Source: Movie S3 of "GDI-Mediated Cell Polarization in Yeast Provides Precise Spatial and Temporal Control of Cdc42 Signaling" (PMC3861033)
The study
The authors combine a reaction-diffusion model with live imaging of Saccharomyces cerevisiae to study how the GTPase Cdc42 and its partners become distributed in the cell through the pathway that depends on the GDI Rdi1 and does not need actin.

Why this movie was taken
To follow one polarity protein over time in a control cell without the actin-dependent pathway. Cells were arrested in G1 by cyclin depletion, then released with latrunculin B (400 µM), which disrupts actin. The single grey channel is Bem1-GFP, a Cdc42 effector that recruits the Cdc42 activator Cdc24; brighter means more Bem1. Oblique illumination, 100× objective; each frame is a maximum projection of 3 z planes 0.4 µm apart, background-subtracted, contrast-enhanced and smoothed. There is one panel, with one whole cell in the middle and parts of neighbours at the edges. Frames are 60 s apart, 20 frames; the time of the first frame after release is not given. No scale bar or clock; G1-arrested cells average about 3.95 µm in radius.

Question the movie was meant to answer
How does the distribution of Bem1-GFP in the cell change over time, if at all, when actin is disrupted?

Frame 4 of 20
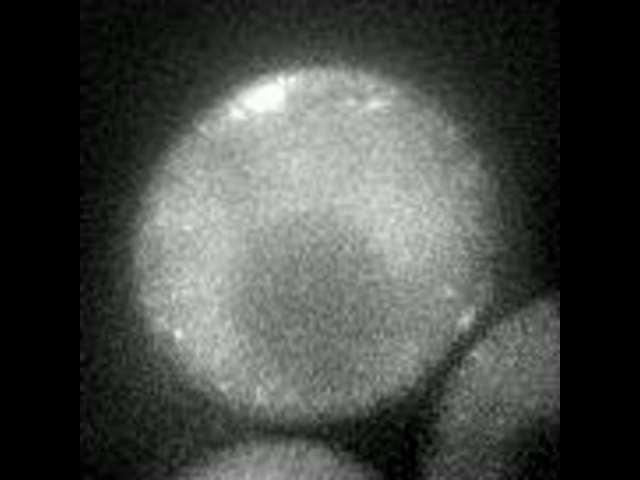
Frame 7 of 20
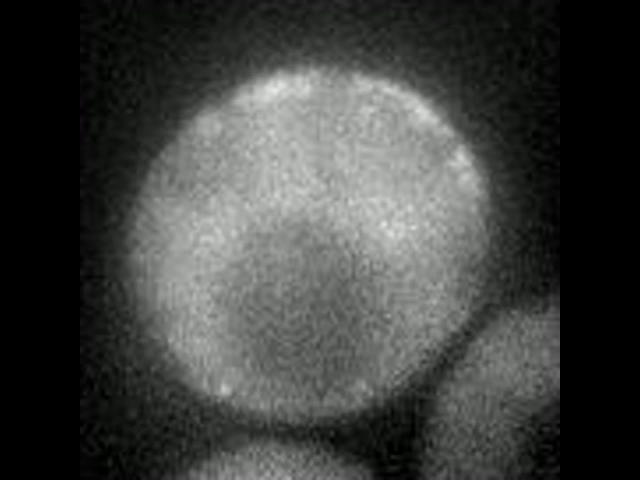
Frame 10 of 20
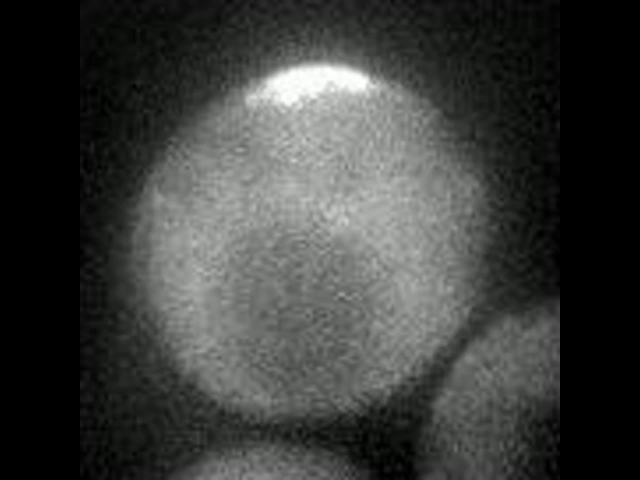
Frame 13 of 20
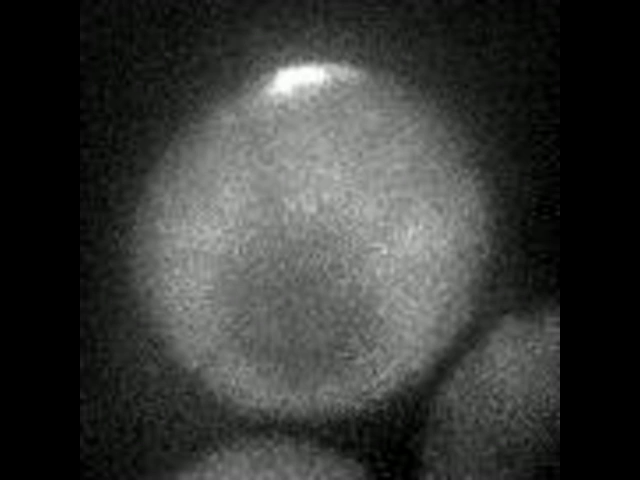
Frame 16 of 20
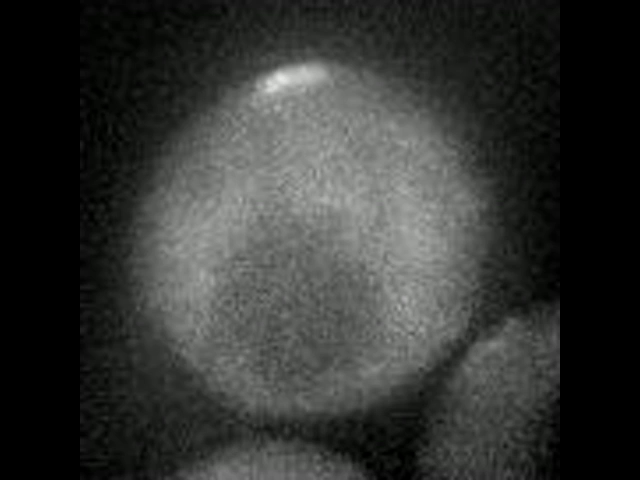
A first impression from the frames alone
Total cortical Bem1 seems to jump in one minute, suggesting a gain switch and not only redistribution between rivals. Seen: for seven minutes the cortex carries only weak or short-lived clusters. Between frames 8 and 9 the arc becomes a broad, saturated cap. The weak arc and right-hand domain in frame 8 look too dim to supply that cap just by moving their Bem1, so cortical Bem1 probably rises overall. Cytoplasmic signal shows no matching step, though a large pool could hide it. Known: competition moves material from losers to winner, and G1 CDK activity helps trigger polarisation. Inference: an exploratory state with weak feedback may switch to a committed state when a cell-cycle input or threshold raises feedback gain. Alternatives are a nonlinear takeoff of one cluster at constant gain, or a patch rotating into the thin slab.

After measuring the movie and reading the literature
Bright cap appears fast; total jump unproven
In one yeast cell a bright Bem1 cap replaces a speckled arc within a minute or two, but total membrane Bem1 in the visible slice rises over several minutes with no reliable step at that moment, so the images do not show a sudden turn-up of feedback.

The missing tests come first. One cell, one transition and no cell-cycle marker cannot reveal why the cap formed; full-volume, unsaturated stacks with a Whi5 reporter would be needed. The cause is untested.

When a yeast cell chooses a growth site, Bem1 gathers at one spot on its membrane. The first reader suspected that total membrane Bem1 jumped within a minute, as if feedback had been turned up. The visible change is real: at frame 8 the upper cortex is a speckled arc, at frame 9 a bright cap, and saturated pixels rise from 37 to 725. The cap sector grows 296, 451, 623 over frames 7-9 and then levels off.

A one-minute jump in the total is not established. I remeasured the upper arc with 12 combinations of edge and baseline. None put the 8-to-9 step above two standard deviations of the other steps, although seven reached 1.5. A two-pixel edge shift in frame 9 is worth nearly as much as the step. Two of 12, using a per-frame baseline, instead show a significant jump a minute earlier, at 7 to 8. So a step may exist, but its timing depends on the method. A slower net rise is robust: frames 10-11 exceed frames 5-6 by 1.31- to 2.0-fold in all 10 usable choices. The reader was therefore probably right that cortical Bem1 increases overall. The right flank empties as the cap grows, but the flanks lose anywhere from a third to all of what the cap gains, so redistribution is substantial and not proven dominant. Synthetic caps show that the method detects a 25% addition despite clipping.

Fast growth needs no new gain. The authors' control-parameter simulation rises up to about 1.6-fold per minute, against 1.4- to 1.5-fold in this cap, although that is Cdc42 density and not Bem1. The one GFP-Cdc42 movie also shows a fast, noisy rise. I prefer nonlinear takeoff fed by both flanks and cytosol; a gradual feedback increase or a patch moving within the thin slab remain open.

Fig. 3F of the source prints this transition and 3G its width collapse. The paper itself proposes cell-cycle strengthening of feedback as a switch. Later work tested that idea directly: Bem1 accumulation at active Cdc42 requires Cdk1 (PMC5536948); competition for a shared pool is also published (PMC4728132). What is left as new is one baseline-sensitive curve from one cell, so the interest is low.

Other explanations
(1) Abrupt gain switch from a cell-cycle input at frames 7-9 (about 10%). For: the 3.3-3.7 SD 7->8 step with per-frame baseline; Cdk1-dependent Bem1 accumulation is known (PMC5536948). Against: 0 of 12 choices significant at 8->9, step position moves with baseline, no reporter. 
(2) Gradual feedback strengthening over frames 5-9, with the snap as its late phase (about 15%). For: robust net rise over minutes. Against: nothing decisive; not separable from fixed gain. 
(3) Patch or arc moving into the imaged slab (about 15%). For: maximum projection of 3 planes 0.4 um apart in oblique illumination, so most cortex is unseen. Against: vacuole/cytoplasm ratio steady (0.646, 0.645 in frames 8, 9), centre shift about 2 px, and the arc was already there; none of these excludes lateral patch movement. 
(4) Display effect only (about 5%): clipping and contrast exaggerate the snap, but the cap-sector increase is real.

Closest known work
Nearest: PMC3861033 (source, opened): same cell and transition, narrowing and brightening, and a cell-cycle feedback switch; lacks an integrated cortical Bem1 curve. 
PMC5536948 (Witte 2017, opened in passages): Cdk1 activation required for Bem1 accumulation at sites of optogenetic Cdc24 recruitment, about 12 min after Whi5 exit; tests the proposed mechanism directly. Different perturbation. 
PMC4728132 (Wu 2015, opened in passages): clusters compete for a shared pool; notes serial cluster assembly and disassembly in latrunculin. Different strains and synchrony. 
PMC7328677 (review, opened in passages): biphasic Cdc42 polarisation in G1. 
PMC11352540 (opened in passages): switch-like and bistable pheromone response. 
Left as new: only an integrated arc measurement for one cell, baseline-dependent.

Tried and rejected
My own first conclusion, that the cap is mostly redistribution (cap +313, flanks -294 to -295, frames 7-10), held for the default baseline but not for the per-frame one (+434 against -98), so it was narrowed. Normalising by whole cell, cytoplasm or neighbour gives frame 9/frame 8 = 1.17, 1.17, 1.22 and frame 10/frame 8 = 0.98, 0.96, 1.01. Saturation filling raises the 8->9 step only from 18% to 20%. The cytosolic depletion test has no power. The thresholded bright-pixel sum was rejected as a measure of total. Focus change not seen.

